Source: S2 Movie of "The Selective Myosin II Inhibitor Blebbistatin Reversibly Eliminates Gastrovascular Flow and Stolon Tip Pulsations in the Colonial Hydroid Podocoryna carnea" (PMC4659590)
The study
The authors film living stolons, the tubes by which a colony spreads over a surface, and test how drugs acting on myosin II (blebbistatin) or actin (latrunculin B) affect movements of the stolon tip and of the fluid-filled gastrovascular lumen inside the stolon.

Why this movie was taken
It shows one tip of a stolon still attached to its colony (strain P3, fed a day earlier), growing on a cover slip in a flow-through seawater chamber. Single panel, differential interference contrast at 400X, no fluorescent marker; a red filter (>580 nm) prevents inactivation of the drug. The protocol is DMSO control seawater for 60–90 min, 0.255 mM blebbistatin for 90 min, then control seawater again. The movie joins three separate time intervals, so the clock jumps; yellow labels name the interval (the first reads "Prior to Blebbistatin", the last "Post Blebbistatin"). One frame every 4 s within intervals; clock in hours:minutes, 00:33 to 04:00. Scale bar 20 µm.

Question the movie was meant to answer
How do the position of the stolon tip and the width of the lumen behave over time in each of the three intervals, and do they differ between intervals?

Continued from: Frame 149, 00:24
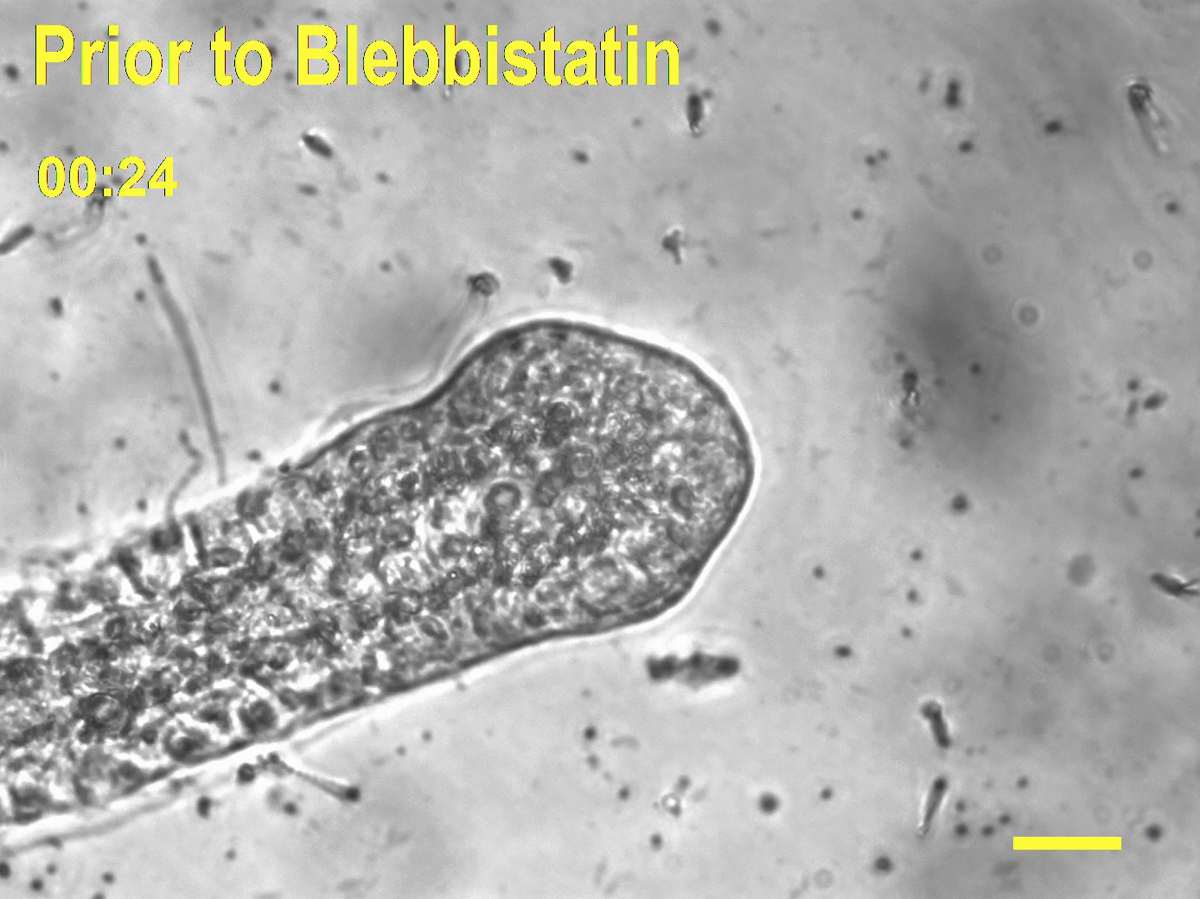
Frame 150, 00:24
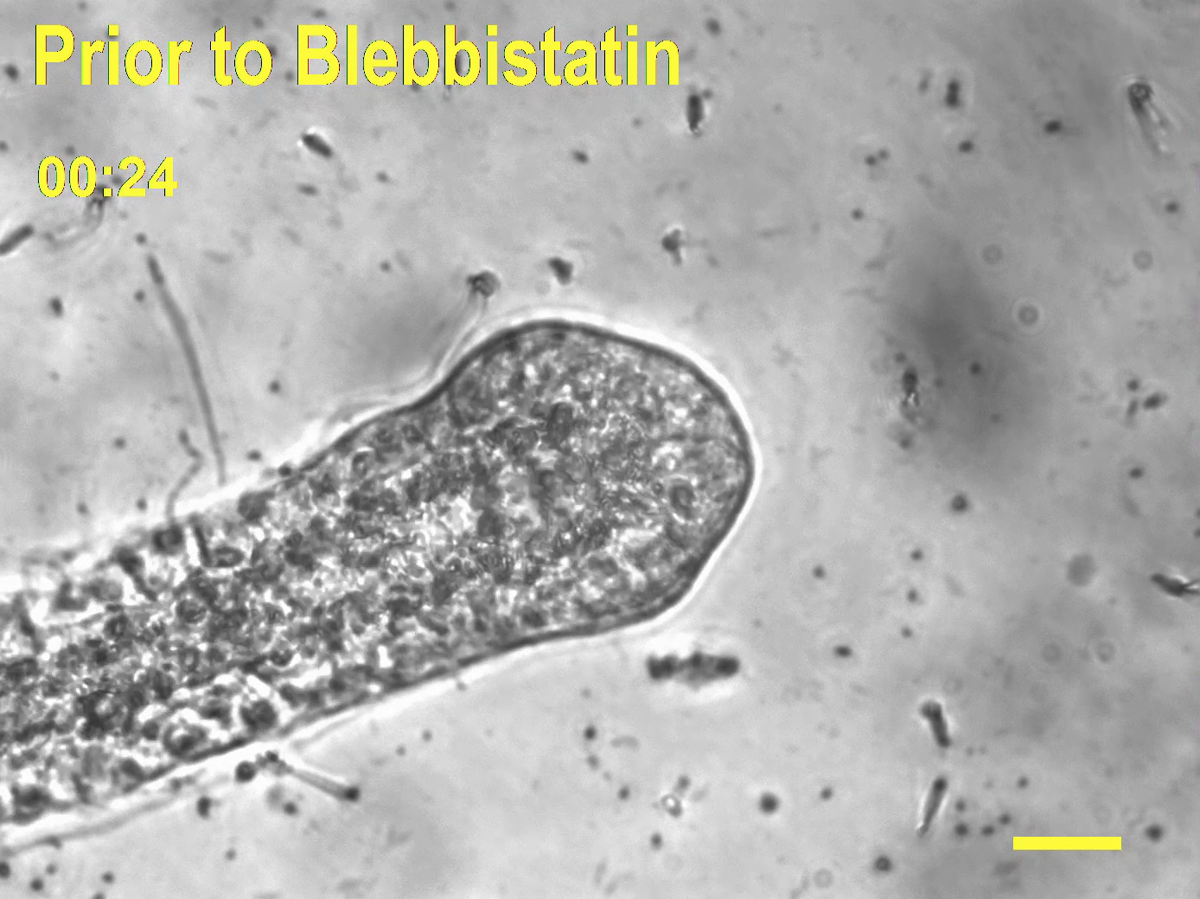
The stolon is caught in mid-closure: within this single 4 s step the dark rows bordering the lumen continue to converge, by a further 1–2 µm, and the pale channel near the cap's base shrinks and is partly covered by granular material and dark cells. A conspicuous rounded body there can no longer be identified. The apex meanwhile moves by less than about 0.5 µm, and the large vacuolated cells along both flanks nearly keep their places.

Lining cells bulging into the lumen, or fluid and loose cells being swept through it, could produce this reshuffling; without a body that can be followed, the flow direction is uncertain. Closure running ahead of any tip movement matches the start of earlier emptying phases. The notch between neck and cap persists without withdrawal, so my earlier link between the shoulder and active shortening of the cap is weaker.

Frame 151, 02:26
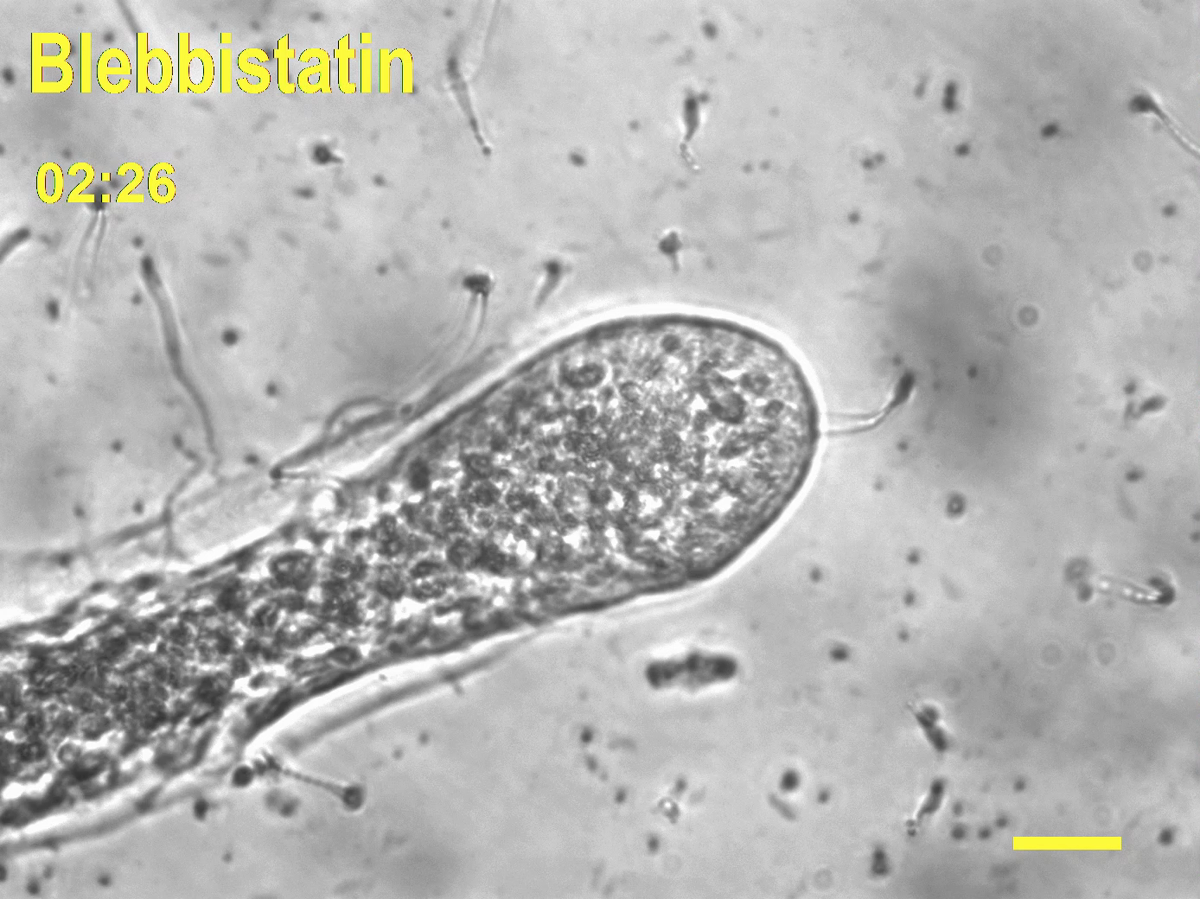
The stolon is now in blebbistatin after an unfilmed gap of two to three hours, depending on how the clock is read, and its living tissue has drawn away from its casing. Pale gaps of roughly 7–11 µm separate the narrowed neck from thin films on both flanks, so the tissue has shrunk inside what is very probably the perisarc. Lower luminal pressure, lost adhesion or tissue drawn tipward could cause this; contraction is less likely with myosin II inhibited. In this species, stolon tips relaxed with blebbistatin are known to collapse, while older stolons keep an open lumen [PMC4567339].

The tip lies about 15 µm farther out, but some of that gain may predate the drug. Control pulses gained about 1 µm each, so it is well short of what they would predict over such a gap, and growth probably slowed or paused. The cap is intact and its sharp notch has gone.

In the neck, thin flanks replace the coarse vacuolated cells, and rounded bodies and dark granules crowd the core, with no clear channel reaching the cap. These may be rounded endodermal cells or packed luminal contents. One frame cannot show whether pulsation persists.

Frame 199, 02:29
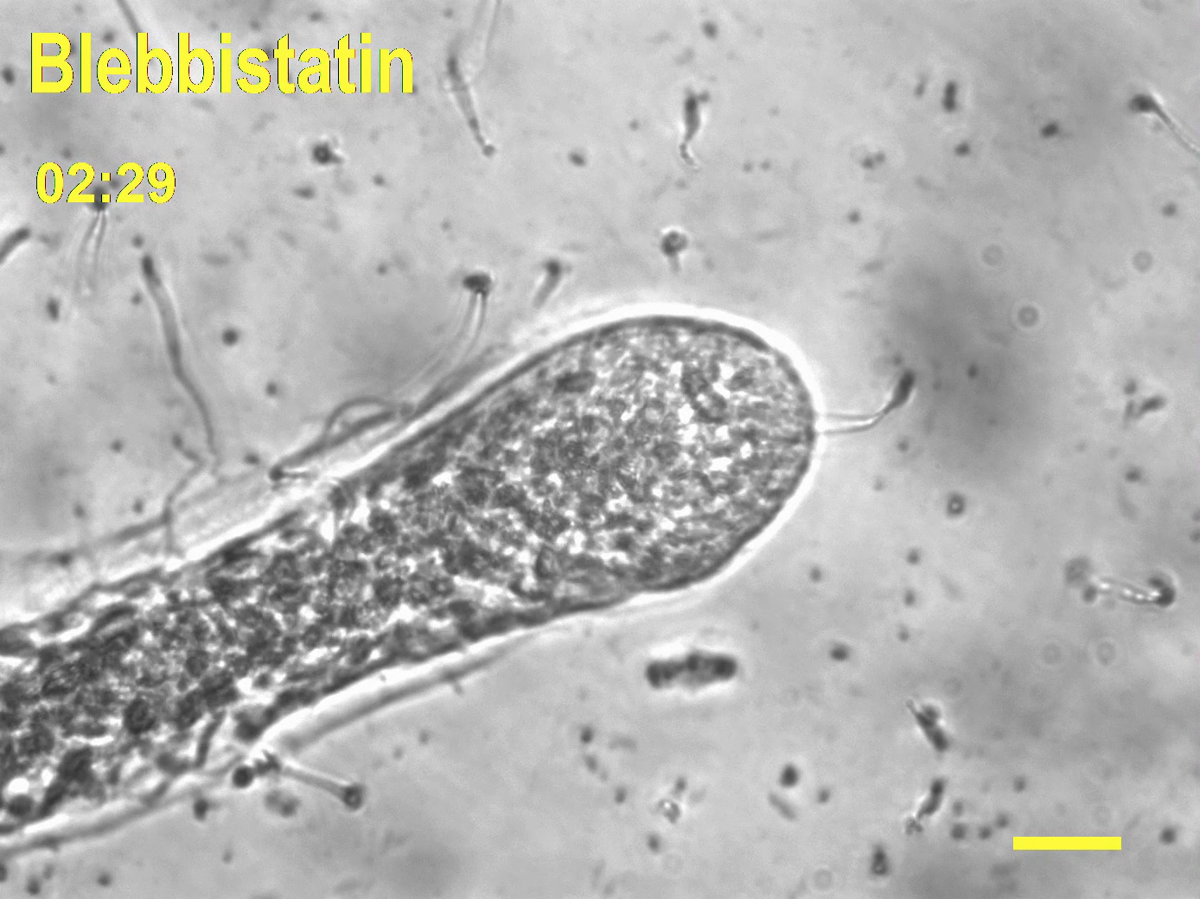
In blebbistatin the stolon has nearly stopped pulsing. For more than two minutes the apex does not move measurably, the neck keeps its width, and the dark rows bordering its core stay a constant distance apart, where control seawater would have brought a lumen swing of about 10 µm. The loss of both movements fits a need for myosin II contraction, either in the stolon's own epithelia or in the polyps and colony that push fluid in. In earlier work on this species neither stolon lumens nor polyps varied in size in blebbistatin [PMC4567339]. Drug injury is also possible, and washout will help test that.

The arrest is not complete. In the last minute the tissue of the whole cap begins to slide colonyward, by about 2 µm, and the apex slips back just under 1 µm, with no change in the lumen. Residual contraction or slow tension from the neck could cause this. Rounded bodies and dark granules in the neck core also keep changing neighbours, perhaps stirred by endodermal flagella (driven by dynein, not myosin II) or drifting loose. The gaps beside the perisarc persist, so the tissue has not re-expanded.

The clock now runs forward, having counted down before, so the length of the gap before this interval remains uncertain.

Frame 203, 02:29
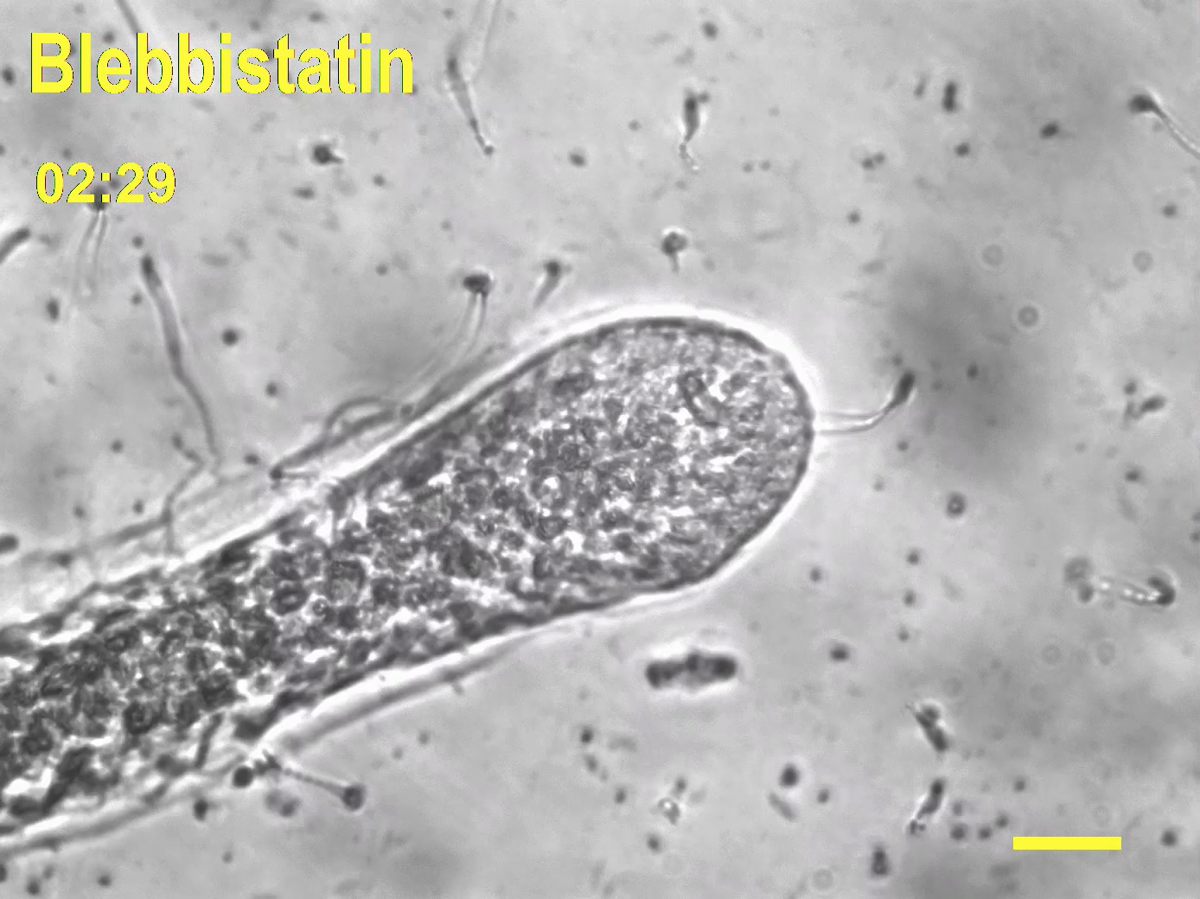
In blebbistatin the stolon barely moves: over about 16 s the apex and neck borders shift by less than about 1 µm, cap tissue continues its slow slip toward the colony by about half a micrometre, and tissue and perisarc remain separated along the neck. The abrupt change from rounded bodies to fine bright granules and back is a focus shift, since debris outside the stolon changes with it, so it is not a cell response. This is too short to add much to the lost pulsation.

The different planes do show that the cap and neck are densely filled. Fine refractile granules, perhaps in the ectoderm, occupy one level and coarser rounded cells or luminal contents another, with no open channel toward the cap at either. That supports a narrow or collapsed lumen. A rod-like body about 8–10 µm long, possibly a nematocyst, keeps its place among its neighbours in the cap, so the cap tissue slips as a unit rather than flowing.

Part of the internal reshuffling I described earlier in the drug may therefore have been focus drift, which weakens the case for flagellar stirring.

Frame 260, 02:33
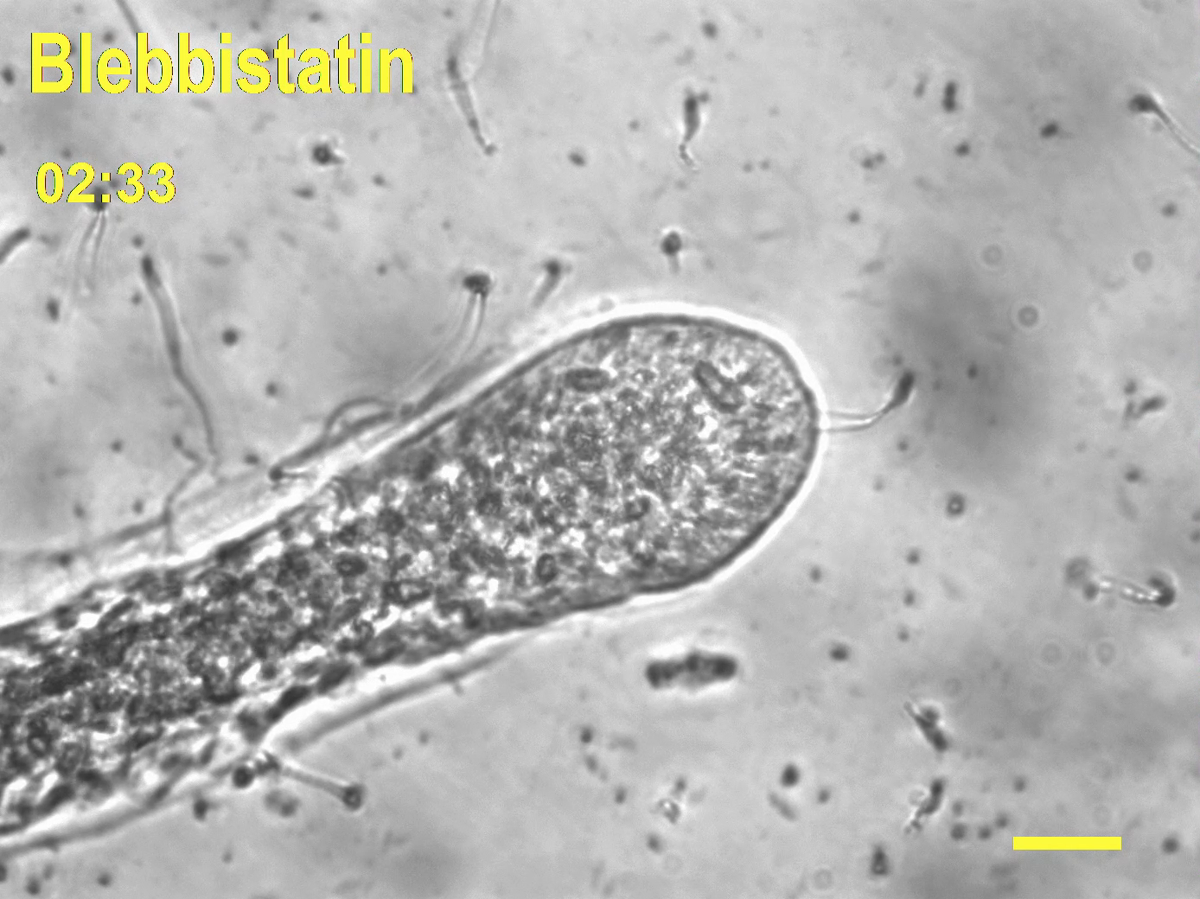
In blebbistatin the stolon tip makes one slow, weak excursion and recovers it. In the first half minute or so the cap finishes slipping colonyward, leaving the apex about 1.5–2 µm behind its place at the start of drug filming. Over the next two minutes the cap tissue moves back tipward by about 4 µm, carrying the rod-like body and a second oval one, perhaps nematocysts, and the apex regains about 1.5–2 µm. It then settles back slightly, so the tip ends where it stood before the slip, with no real growth, while debris fixed on the cover slip stays put.

The lumen does not take part: no sustained pale channel opens toward the cap, the dark rows bordering the core stay 12–13 µm apart in the mid-neck, and the gaps beside the perisarc remain. Finer granules in the colony-side core could be residual lumen contents or another focal level.

My earlier "stopped" therefore fits the lumen better than the tip. A single slip and return, smaller and several times slower than a strong control pulse, could be residual myosin II contraction and relaxation, elastic recoil, or a faint pressure change from the colony. Continued movement also argues against outright tissue death.

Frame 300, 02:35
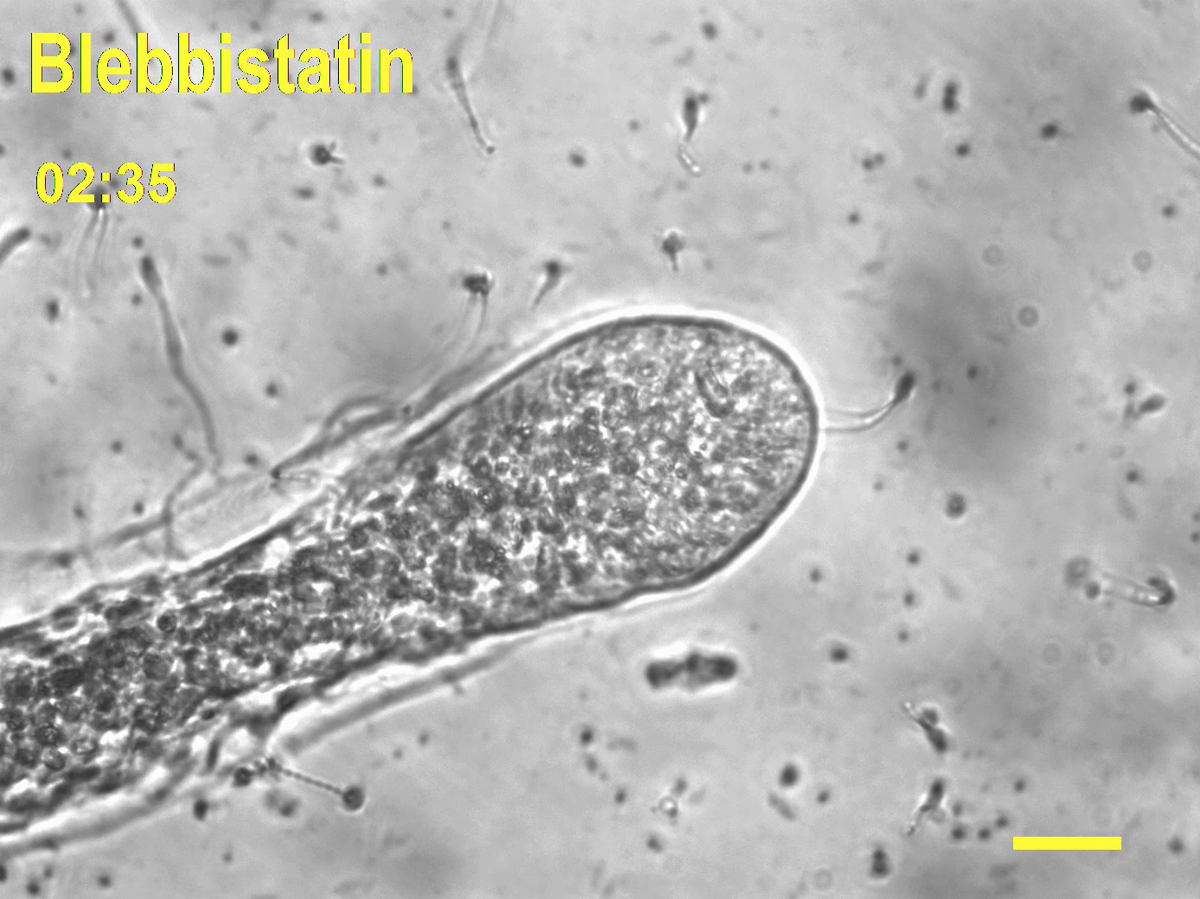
In blebbistatin the stolon tip is quiet again. Over roughly two and a half minutes, most of a control cycle, the apex and cap outline stay within about 0.5 µm, the cap tissue shifts by no more than about 1 µm, and no pale channel opens toward the cap. The slow slip and return seen before does not repeat, so it was an isolated movement rather than a rhythm, and the regular swings of tip and lumen remain absent. This still fits a need for myosin II, in the stolon or in the colony that supplies its fluid.

The neck stays drawn in from its perisarc and packed with rounded bodies about 3 µm across, probably endodermal cells or loose cells in a nearly closed lumen. They change neighbours, with only a slow overall drift of about 1 µm tipward, so there is no clear flow. Small bright spaces appear along one flank near the base of the cap, perhaps as cells there loosen or separate. Focus drifts meanwhile, which could explain some of this and the loss of the oval body from the cap, while the rod-like body remains nearby.

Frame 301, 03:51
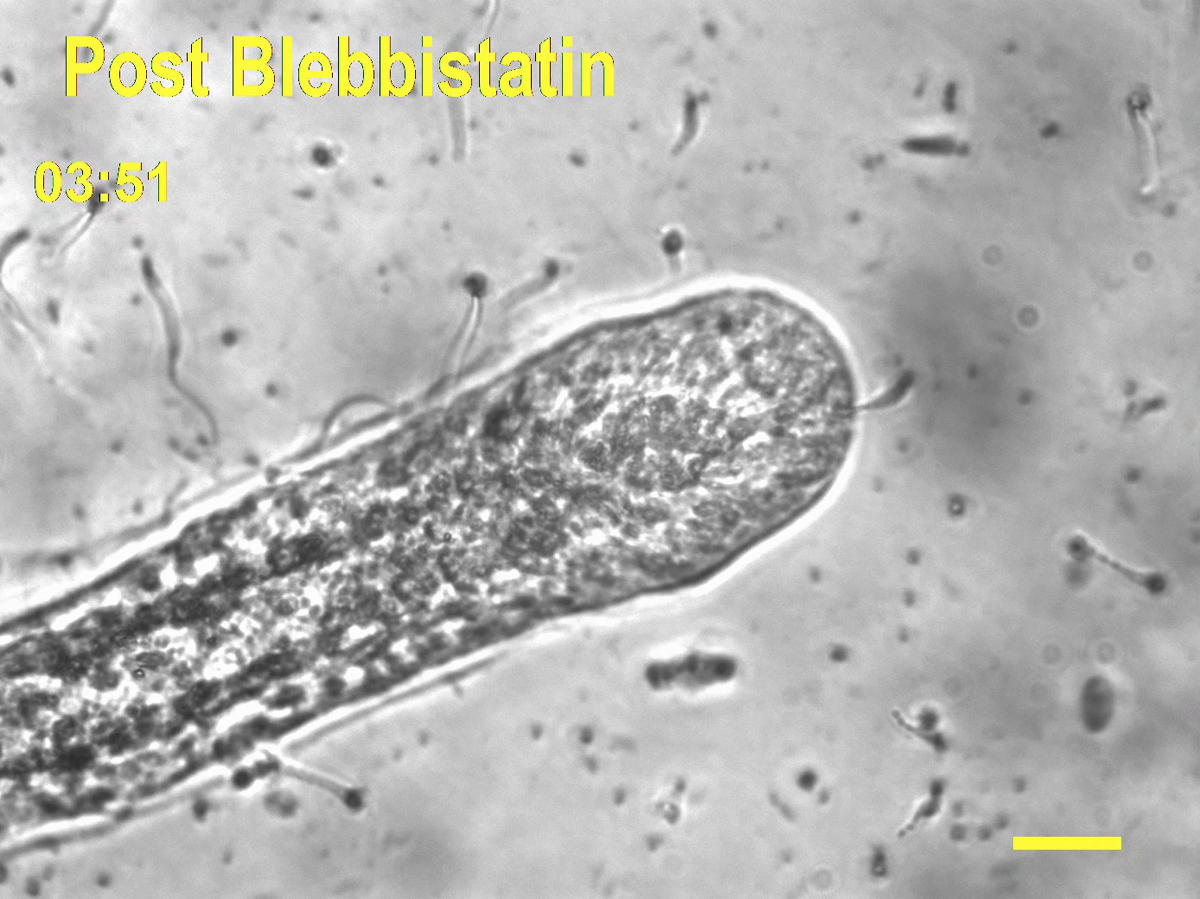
After the switch back to drug-free seawater, the stolon has regained much of its control architecture, so the blebbistatin state was not irreversible injury. The neck tissue has re-expanded by about 10 µm in the mid-neck, roughly halving the gaps beside the perisarc. The crowded core has sorted back into layers: vacuolated cells with bright spaces along both flanks, dark bordering rows inside them, and a pale, granule-filled lumen between. This channel is open on the colony side and fades before the cap, whose center holds a dense granular core.

Restored myosin II activity could let the colony pump fluid again, or let the stolon's own epithelia regain tension and shape; renewed luminal pressure would explain the refilled tube either way.

The apex lies about 8–9 µm farther out, a small gain for an unfilmed gap of some 76 minutes by the clock. That gap probably includes drug exposure as well as washout, so it gives no recovery rate. Whether pulsation has returned needs further frames.

